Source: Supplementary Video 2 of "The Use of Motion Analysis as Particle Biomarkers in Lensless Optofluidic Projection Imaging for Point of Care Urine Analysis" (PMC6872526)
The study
The authors build a low-cost lensless device in which a liquid sample sits in a clear PDMS channel (1 mm wide, 80 µm high) clamped onto a camera sensor under a white LED. They film the shadows of particles and ask whether motion can help tell urine constituents apart.

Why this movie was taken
It is the positive control for the flagellated parasite Trichomonas vaginalis, cultured from a patient in modified Diamond's medium and injected into the channel; the flow was then paused. It is original, unprocessed video in a single panel, showing a quarter of the field of view. There is no stain or label: grey levels are projected light and shadow, and objects higher above the sensor look larger and less clear. The parasites can be up to 20 µm long; the paper does not name the other objects in view. 200 frames, about 8 s (25 frames per second). Sensor pixel 1.12 µm; no scale bar is visible in the frames shown.

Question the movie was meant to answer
What do the parasites look like on this device, and how, if at all, do individual ones move when the fluid is not flowing?

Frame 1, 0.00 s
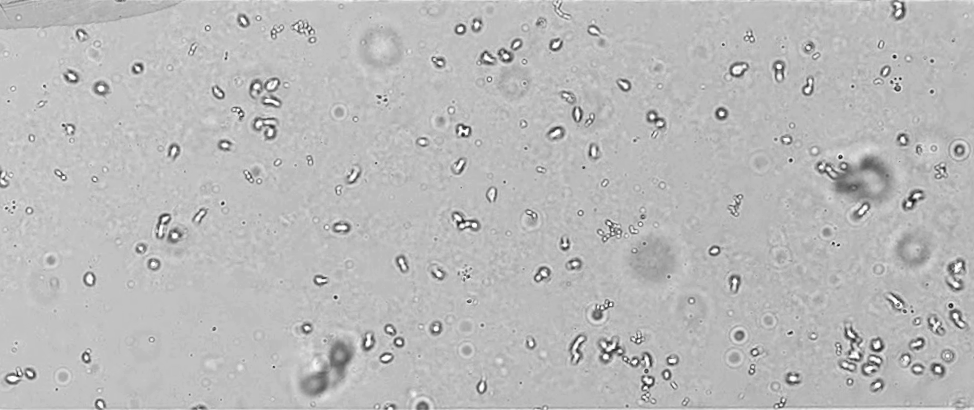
The system is a culture of *Trichomonas vaginalis*, a single-celled flagellate of the human urogenital tract, resting in nutrient medium inside a shallow channel. From other work, each cell carries four free anterior flagella and a fifth bound along an undulating membrane, with a stiff microtubule rod, the axostyle, projecting at the rear. Beating flagella make the cell jerk, rock and turn, and the soft body can change shape. With flow paused, self-driven motion should stand out as irregular and different from cell to cell, whereas residual drift would carry neighbours together and Brownian motion would only jiggle small particles.

At this moment the population is mixed and mostly well spread. Oval to round bodies with bright centres and dark rims, roughly 10–20 µm if the frame keeps the sensor's pixel scale, are candidate parasites. A few have a faint point or fuzzy edge that might be an axostyle or flagella, but individual flagella are not resolved. Elongated bodies, some joined end to end, and chains or clusters of much smaller beads are probably other cells, perhaps yeast or bacteria. Broad, blurred shadows probably come from material higher above the sensor. Shape alone does not settle identity, and one frame cannot show which cells are swimming or alive.

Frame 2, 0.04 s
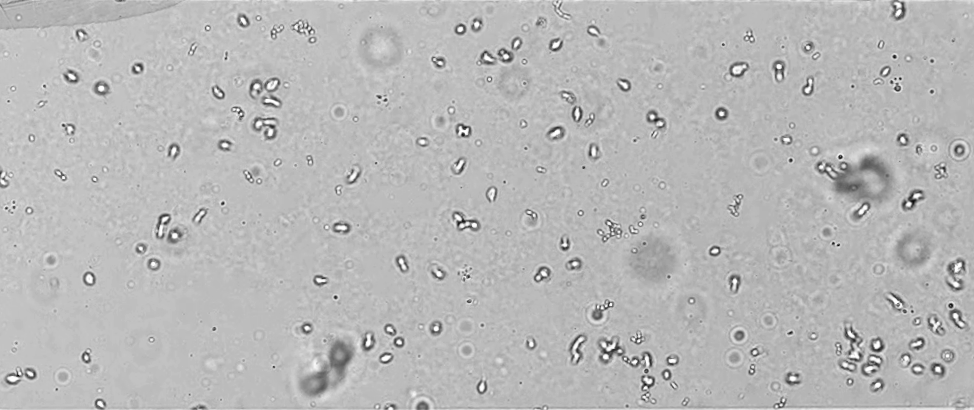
The culture does not visibly change over this single 40 ms step. The candidate parasites, the paired elongated bodies and the small beads all keep their positions, orientations and outlines, and even the round body with the fuzzy edge beside the joined pair shows no clear rocking or change of shape.

Neighbours show no shared shift, which fits the paused flow, but it does not mean the parasites are immotile. If the frame keeps the sensor's pixel scale, a cell swimming at about 25 µm/s would advance only about 1 µm, or one pixel, in this time. A flagellum could also move through part of a beat without visibly displacing the much larger body, and single flagella are not resolved here. Slow swimmers, resting cells and dead cells therefore still look alike, and separating them needs a longer interval.

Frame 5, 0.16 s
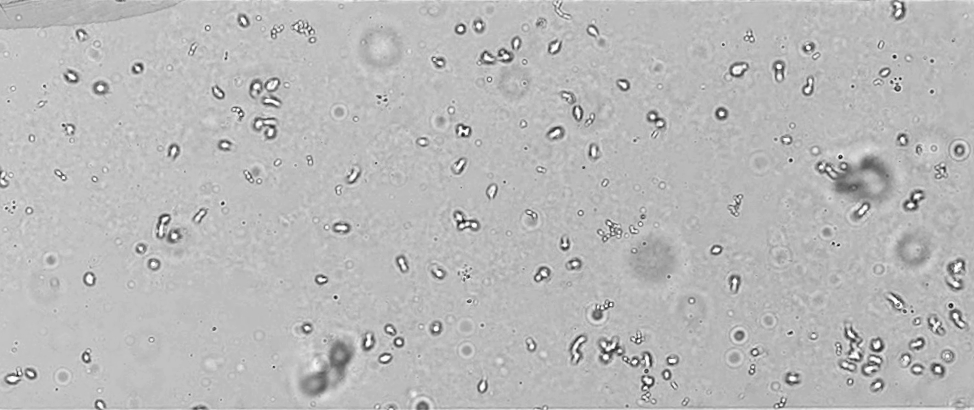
A few of the candidate parasites now power their own movement, while most of the culture stays put. The clearest is one of two neighbouring rounded bodies near the upper edge: it turns by roughly 35° and shifts by about 2–3 µm, if the pixel scale holds, while the body beside it does not move. A spindle-shaped cell nearby shifts by a similar amount. The isolated upright oval near mid-channel leans a few degrees further, only just beyond the error. One tapered cell looks rounder and less pointed, and one half of a dark, touching pair next to the large blurred mass moves slightly against its partner. The round, fuzzy-edged body beside the joined pair does not move.

Brownian motion should move a body about 10 µm wide only around 0.1 µm and turn it by about a degree in 0.12 s, so the turn near the upper edge is probably driven by flagella. Its still neighbour argues against shared drift. The rounder outline could be a cell tilting, or its soft body deforming; these projections cannot separate them. The stationary majority may be resting, stuck, dead or not *Trichomonas*.

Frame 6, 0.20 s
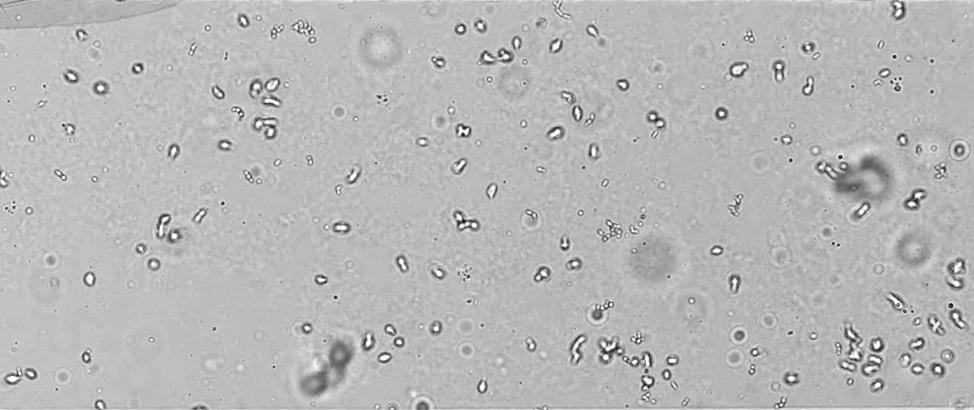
Most of the culture is at rest over this 40 ms step, but the rounded body near the upper edge keeps driving itself. It turns roughly another 20° in the same sense and shifts by about 2 µm, if the pixel scale holds, while the body beside it stays put. In the dark touching pair beside the large blurred mass, one member changes from a round to a longer outline, probably as it tips over. The video's compression refreshes detail around this moment, so some change may be bunched into a single step, but the direction of the turn matches the previous interval.

The joined elongated cells, the round, fuzzy-edged body and the bead clusters hold position, and the mid-channel oval turns too little to measure. Over so short a time a slowly rocking *Trichomonas* and a dead one still look alike, and flagella remain unresolved. Continued turning in one cell among still neighbours fits self-propulsion and shows that the population is not uniformly quiet.

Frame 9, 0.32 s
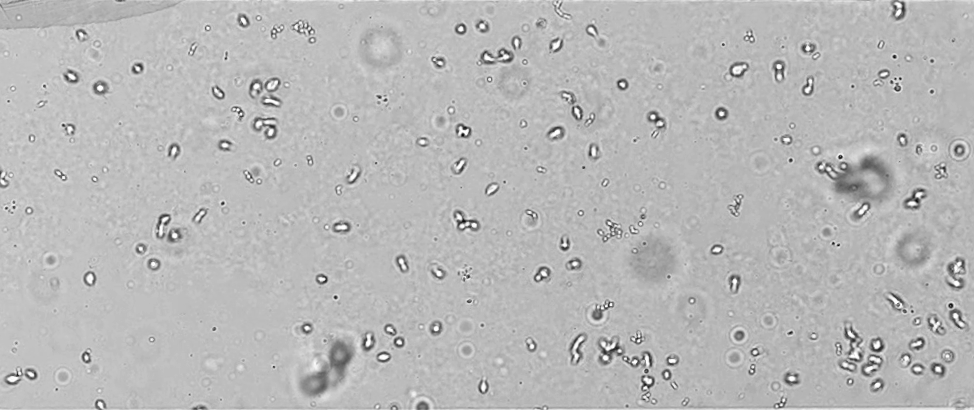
A second parasite is now clearly powering its own movement. The isolated oval near mid-channel, upright at the start, turns clockwise by nearly 30° to a clear diagonal in 0.12 s, with little displacement. The turn is spread over successive frames, fastest at first, so it is a rotation under continuing drive more than a single flick. The rounded body near the upper edge also turns further, the opposite way. Another cell, above the blurred two-lobed mass, loses its pointed end and becomes compact, probably by tipping toward end-on. The joined bodies, bead chains and other close neighbours keep their orientations, so flow is an unlikely cause.

Brownian motion should rotate a body about 10 µm wide by only around a degree in this time, far less than these turns. Flagellar beating is the probable cause, making both turning cells strong *Trichomonas* candidates. Turning without travelling suggests an unbalanced stroke or a cell held near a wall. The flagella remain unresolved, and rolling or body deformation could contribute. Most bodies remain at rest.

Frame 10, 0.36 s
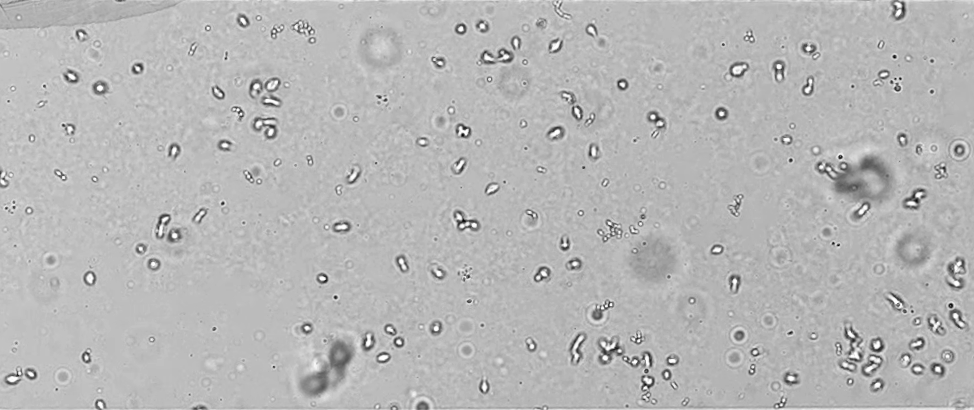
The culture changes very little over this 40 ms step, which is too short to separate slow turning from rest. The mid-channel oval advances only about 5° more in the sense it was already turning, close to the measuring error. No other cell clearly swims, turns or changes shape, and the joined bodies, small rods and bead clusters keep their places.

At this size viscosity stops a cell almost as soon as its drive ends, so it cannot coast: if the oval is still turning, its flagella are still producing torque. A slower step could mean a weaker stroke, more drag from a channel wall, or simply noise, and the unresolved flagella leave these possibilities open. The bead clusters' unchanged arrangement shows no flow fast enough to see in this time.

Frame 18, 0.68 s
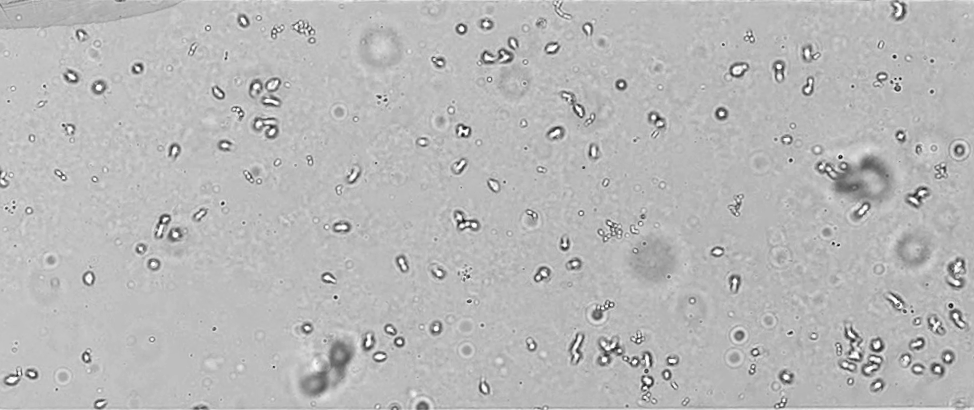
Several cells now move under their own power, each in its own way, while most of the culture stays still; about one in six cell-sized bodies visibly changes pose. The isolated mid-channel oval keeps rotating clockwise, through horizontal to the opposite diagonal, about 85° in 0.32 s. The body near the upper edge turns the other way. A compact body in open fluid above the blurred two-lobed mass holds position until about 0.52 s, then shifts several micrometres sideways and becomes a tapered, pointed oval by 0.68 s. Probably its flagella tipped an end-on cell onto its side, revealing its long axis; true deformation could also contribute, so part of the shift may be turning rather than travel.

Another cell, near the upper right, goes from round to elongated by 0.48 s. The upper member of the joined pair beside the fuzzy-edged body starts to shorten and darken while its lower partner stays put. A few others rotate slightly in different directions, including the dark pair beside the large blurred mass. Bead clusters stay in place, so shared flow is not the main cause. Separate schedules and opposite turning senses fit independent flagellar drive and strengthen the *Trichomonas* identification for these cells, though their flagella remain unresolved.

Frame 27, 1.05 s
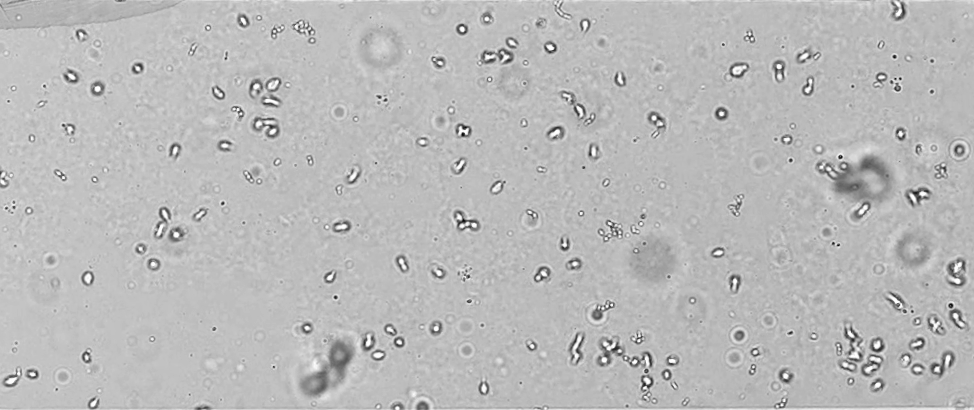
Several parasites are turning under their own power, and they mostly pivot in place rather than swim away. The clearest is the upper member of the joined pair beside the round, fuzzy-edged body. It shortens to a compact, dark spot, then lengthens by 1.05 s, leaning the opposite way. It probably swung through a near end-on pose, with contact at its lower end acting as a pivot, so the pair is two separate cells.

A round cell in the upper half becomes elongated within about 0.1 s, around 0.88–0.92 s, by tipping up out of an end-on pose. The oval near mid-channel continues its clockwise rotation at the same pace, from one diagonal through upright to the other, close to 90° in 0.37 s. The tapered cell above the two-lobed mass shortens and steepens, and the spinning body near the upper edge turns round. Bead clusters between them hold still, so each turn is probably driven by that cell's own flagella. Repeated turning with little travel favours cells tethered or close to a wall, though body deformation may contribute.

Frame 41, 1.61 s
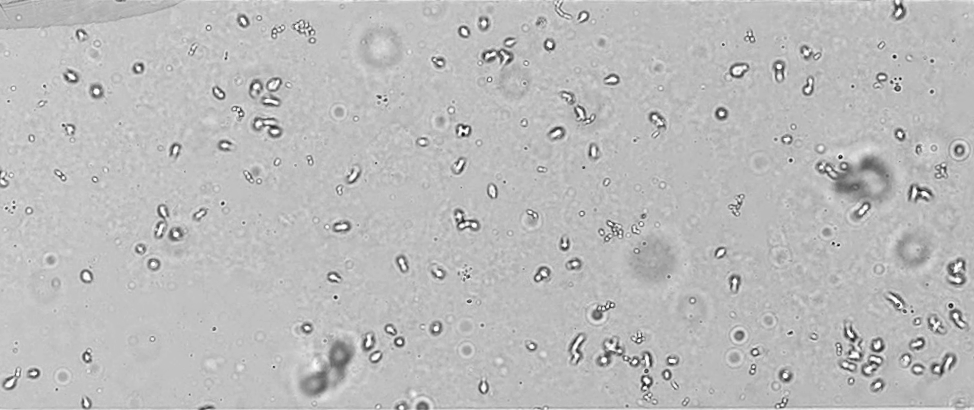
Two neighbouring parasites now show sustained turning in opposite senses. The mid-channel oval continues the same clockwise rotation, passing from one diagonal through horizontal to nearly upright, roughly 120° in 0.56 s with only slight displacement. The tapered cell above and to its right turns counterclockwise, from upright to past horizontal, and its centre shifts about 9–10 µm if the scale holds. Much of that shift comes with the narrow end leading, so this cell probably swims slowly as it turns.

Opposite rotation, with bead clusters between them almost unmoved, argues strongly against swirling fluid; each cell probably generates its own torque by flagellar beating. The mid-channel oval fits loose tethering or an unbalanced stroke near a wall, but travel by the tapered cell argues against a fixed anchor there.

The tapered cell above the two-lobed mass also passes through a compact outline on its way to the opposite diagonal, probably by tipping. Many other bodies remain still.

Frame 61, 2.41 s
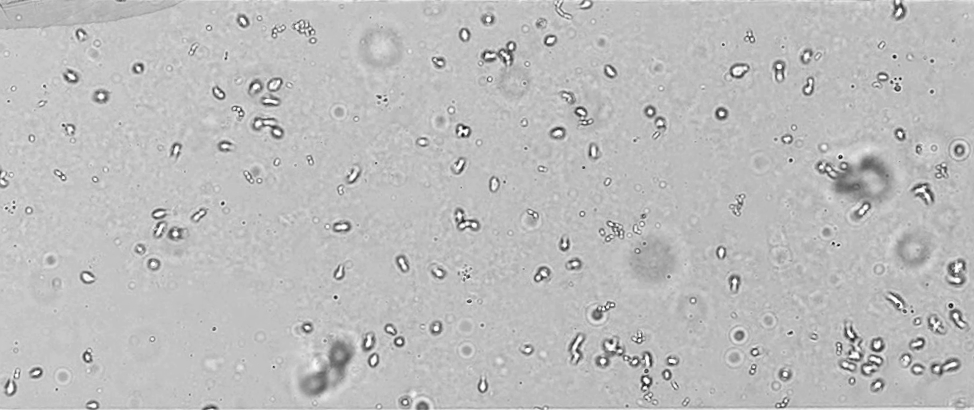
The spinning parasite at mid-channel keeps driving itself in the same direction, making roughly another half-turn (0.6–0.7 turns per second) from near-upright through horizontal and back. Its centre also creeps several micrometres along a small arc, so a rigid anchor through its middle is less likely than an off-centre tether or tight circling near a wall. The rounded body near the upper edge spins faster, close to one turn per second, in the opposite sense.

The tapered neighbour above and to the right of the mid-channel cell shortens to a compact, dark outline by 1.89 s, lengthens upright by 2.01 s, then leans over while shifting about 9 µm if the scale holds. It probably tipped through end-on and kept swimming slowly, though some of the shift may come from the tipping.

Farther along, a rounded body overlapping a partner slides clear over 0.8 s while the partner and adjacent rod barely move, so they were not firmly joined. The upper member beside the fuzzy-edged body swings from upright to horizontal.

The fluid is not perfectly still: loose beads creep together at about 1 µm/s, and faint specks, probably higher in the channel, at up to about 5 µm/s the same way. Such slow residual flow cannot turn neighbours in opposite senses.

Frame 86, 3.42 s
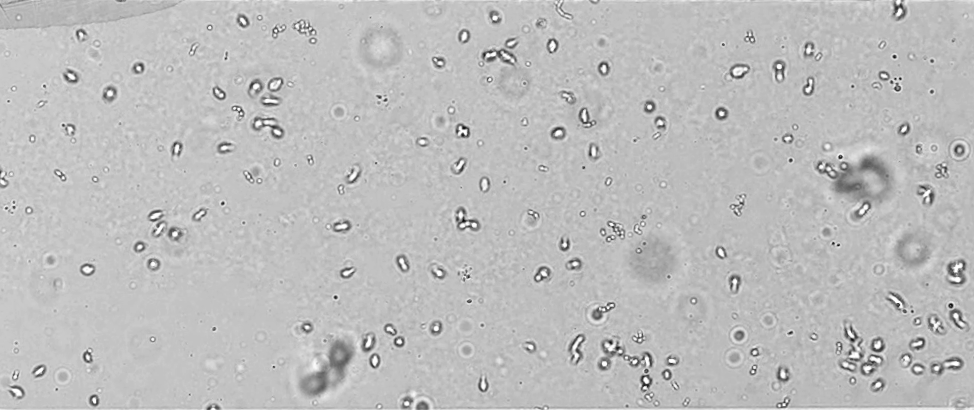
The spinning mid-channel parasite completes roughly another half-turn in the same sense, but its drive is no longer even. It sweeps about 100° by 2.89 s, then only about 70° by 3.42 s, so flagellar torque probably varies, or wall drag changes. Its centre also curves by about 10 µm if the scale holds, favouring tight circling or a loose tether over a fixed pivot.

The tapered neighbour again turns oppositely, then becomes compact and dark by about 3.10 s before lengthening upright, probably another tip through end-on. A cell beside a short bead chain shortens to a compact outline, re-emerges near-horizontal and swings upright, ending with its lower tip at beads that shift only slightly; contact there may act as a pivot, though sticking is unproven.

Well away from these cells, a round, bright-centred body travels about 10 µm fairly steadily while becoming slightly oval. This is in the direction of the slow residual drift but about twice as fast as the fastest drifting specks, so slow swimming is likely. Many neighbours stay put, and the opposed turns remain beyond what shared flow could cause.

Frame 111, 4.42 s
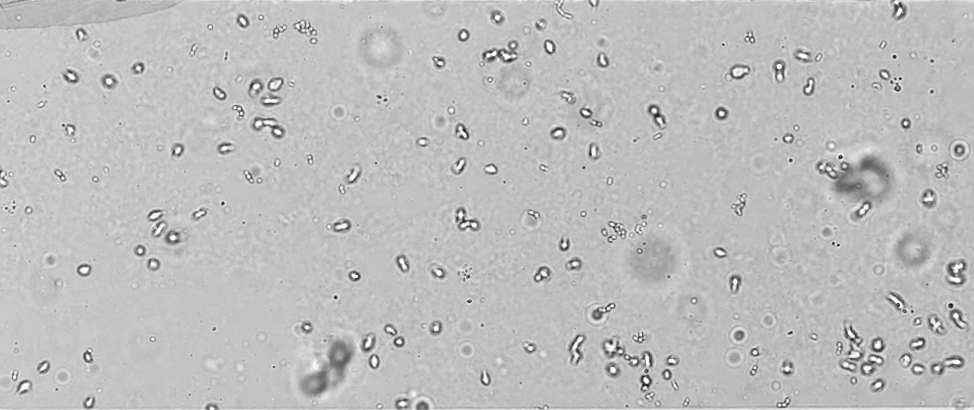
Some parasites now trade spinning for travel. The mid-channel oval makes only about a quarter-turn, from upright to near-horizontal, while its centre moves about 18 µm if the scale holds, mostly before 4.10 s. That makes a fixed tether unlikely; probably its thrust became better aligned with its path, or it came free of the wall.

The cell above the two-lobed mass shortens at 3.74 s, lengthens, turns to near-horizontal by about 4.26 s and shortens again. It has repeated such poses since the start while advancing along a nearly straight line, almost 40 µm so far at about 8 µm/s. This is probably corkscrew swimming: a tilted body swept round its path by its flagella. It moves with the slow residual drift, but faster than any drifting speck.

A bright-centred body far from these cells turns back across the drift and covers about 13 µm at a fairly even pace while its nearest neighbour barely moves. Another round cell moves about 8 µm until it touches or overlaps its neighbour; adhesion is not shown. The body near the upper edge makes a full turn in this second with almost no travel. The cell by the bead chain swings back toward horizontal, so contact there has not locked it. Many other bodies stay still.

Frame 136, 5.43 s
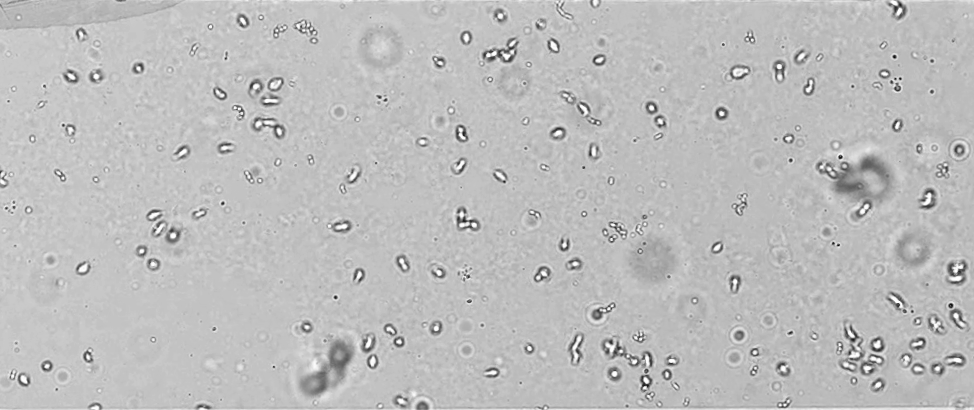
Parasites are still driving themselves, and one now shows a regular cycle. The cell above the two-lobed mass again goes from compact to upright (4.74 s), near-horizontal (5.11 s), compact (5.27 s) and upright, matching its previous sequence after about 0.8 s, and it moves on along the same line. Repeating order with steady advance supports corkscrew swimming, a tilted body sweeping around a cone under sustained flagellar torque.

An oval near the upper edge makes almost a half-turn clockwise while its centre moves only about 5 µm, and close to it the faster spinner completes nearly a full turn the other way. A tapered cell near the lower edge swings a quarter-turn counterclockwise. The mid-channel oval shortens, re-emerges diagonal by about 5.1 s and roughly holds that angle, moving about 12 µm overall if the scale holds, so its spinning is not fixed.

A bright-centred swimmer covers about 16 µm, now against the slow residual drift, so it must be propelling itself. One member of a touching pair draws slightly away from its partner, so they were overlapping or weakly attached; division is not shown.

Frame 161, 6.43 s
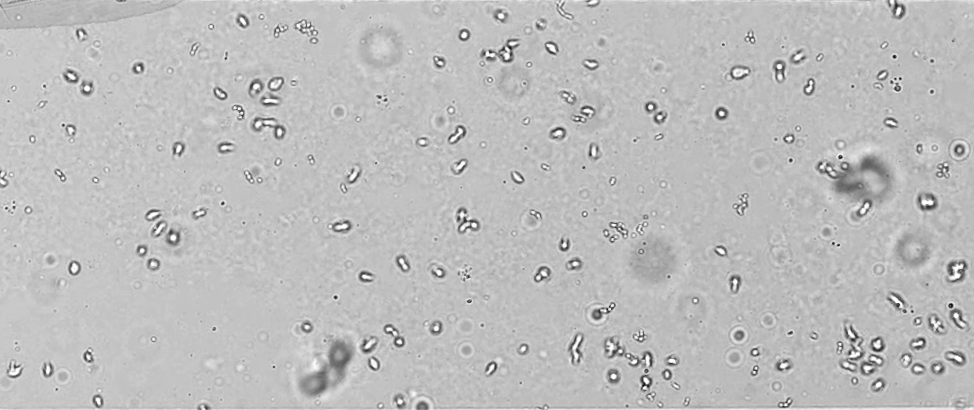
The parasites' own propulsion now visibly moves another object. Beside a tapered cell mid-channel, a short bead chain shifts from the cell's tip round to its flank, about 18 µm if the scale holds, as the cell swings from steep to near-horizontal. The movement is clearest after 5.75 s and runs opposite to the slow residual drift of loose beads elsewhere, so flow is not the cause. The chain is probably stuck to the cell or dragged by fluid its flagella stir. *T. vaginalis* can ingest microbes in other work, but no uptake is visible here.

The mid-channel oval travels about 19 µm while its long axis tilts one way by 5.75 s, then swings steadily back. Its turning sense can therefore reverse, or its body is wobbling out of plane. The oval near the upper edge makes another near half-turn almost in place, whereas the bright-centred swimmer follows a curved path of about 17 µm past a stationary neighbour. The cell above the two-lobed mass keeps cycling as it advances. Individual cells thus favour rotation, travel, or both at once.

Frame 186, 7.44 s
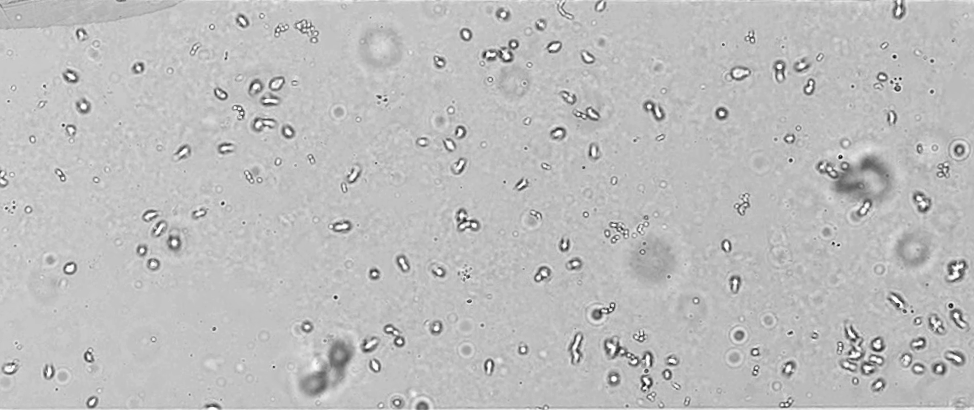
Parasites now part from neighbours they had been touching or overlapping, so these contacts are loose. The cell at the end of the joined pair, among the upright and horizontal ovals, goes from upright to compact, then lengthens sideways and tilts as it moves about 10 µm clear, while its former neighbour stays put. Farther along, an elongated outline opens into two cells: one turns and slides away over about a second while the other stays in place. They were probably overlapping or lightly attached. No division is shown, although the last parting of daughter cells could look similar.

The cell above the two-lobed mass repeats its cycle, near-horizontal (6.43 s), compact, upright, near-horizontal (7.12 s) and compact, in about 0.7 s, while still advancing along its line. This supports corkscrew swimming under sustained flagellar torque.

A bright-centred cell swims about 20 µm, if the scale holds, away from a still neighbour and across the slow residual drift. Another swings from upright through a compact outline to diagonal by 6.91 s, then nearly holds, so turning is uneven in some cells.

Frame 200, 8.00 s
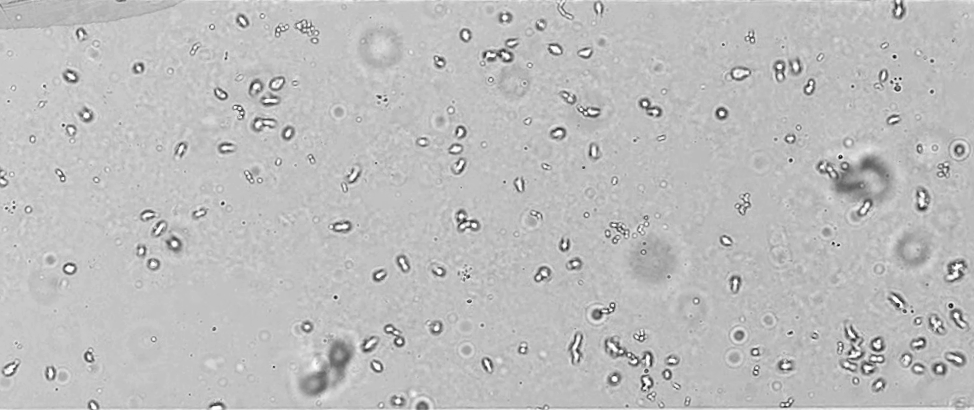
The parasites end the movie still driving themselves, mostly by turning. An isolated mid-channel oval tips toward horizontal by about 7.64 s, then reverses and swings back to upright by 8.00 s, fastest after 7.80 s. Its flagellar torque probably changed direction, although out-of-plane wobble could look the same.

The cell above the two-lobed mass runs its corkscrew cycle again, compact (7.44 s), upright (7.64 s) and near-horizontal (7.92 s), with about 0.8 s between near-horizontal poses. It has now advanced about 65 µm in all, if the scale holds, at a nearly constant 8 µm/s, so its turning and its travel probably share one sustained flagellar drive.

The cell by the bead chain rotates toward horizontal while the chain shifts and tilts slightly with it, supporting attachment or close fluid coupling; no uptake is visible. A bright-centred cell swims about 13 µm, mostly across the slow residual drift.

That drift is too slow, and too uniform in direction, to explain these motions. Many bodies remain still, and this movie cannot say whether they are resting parasites, stuck or dead ones, or other cells.

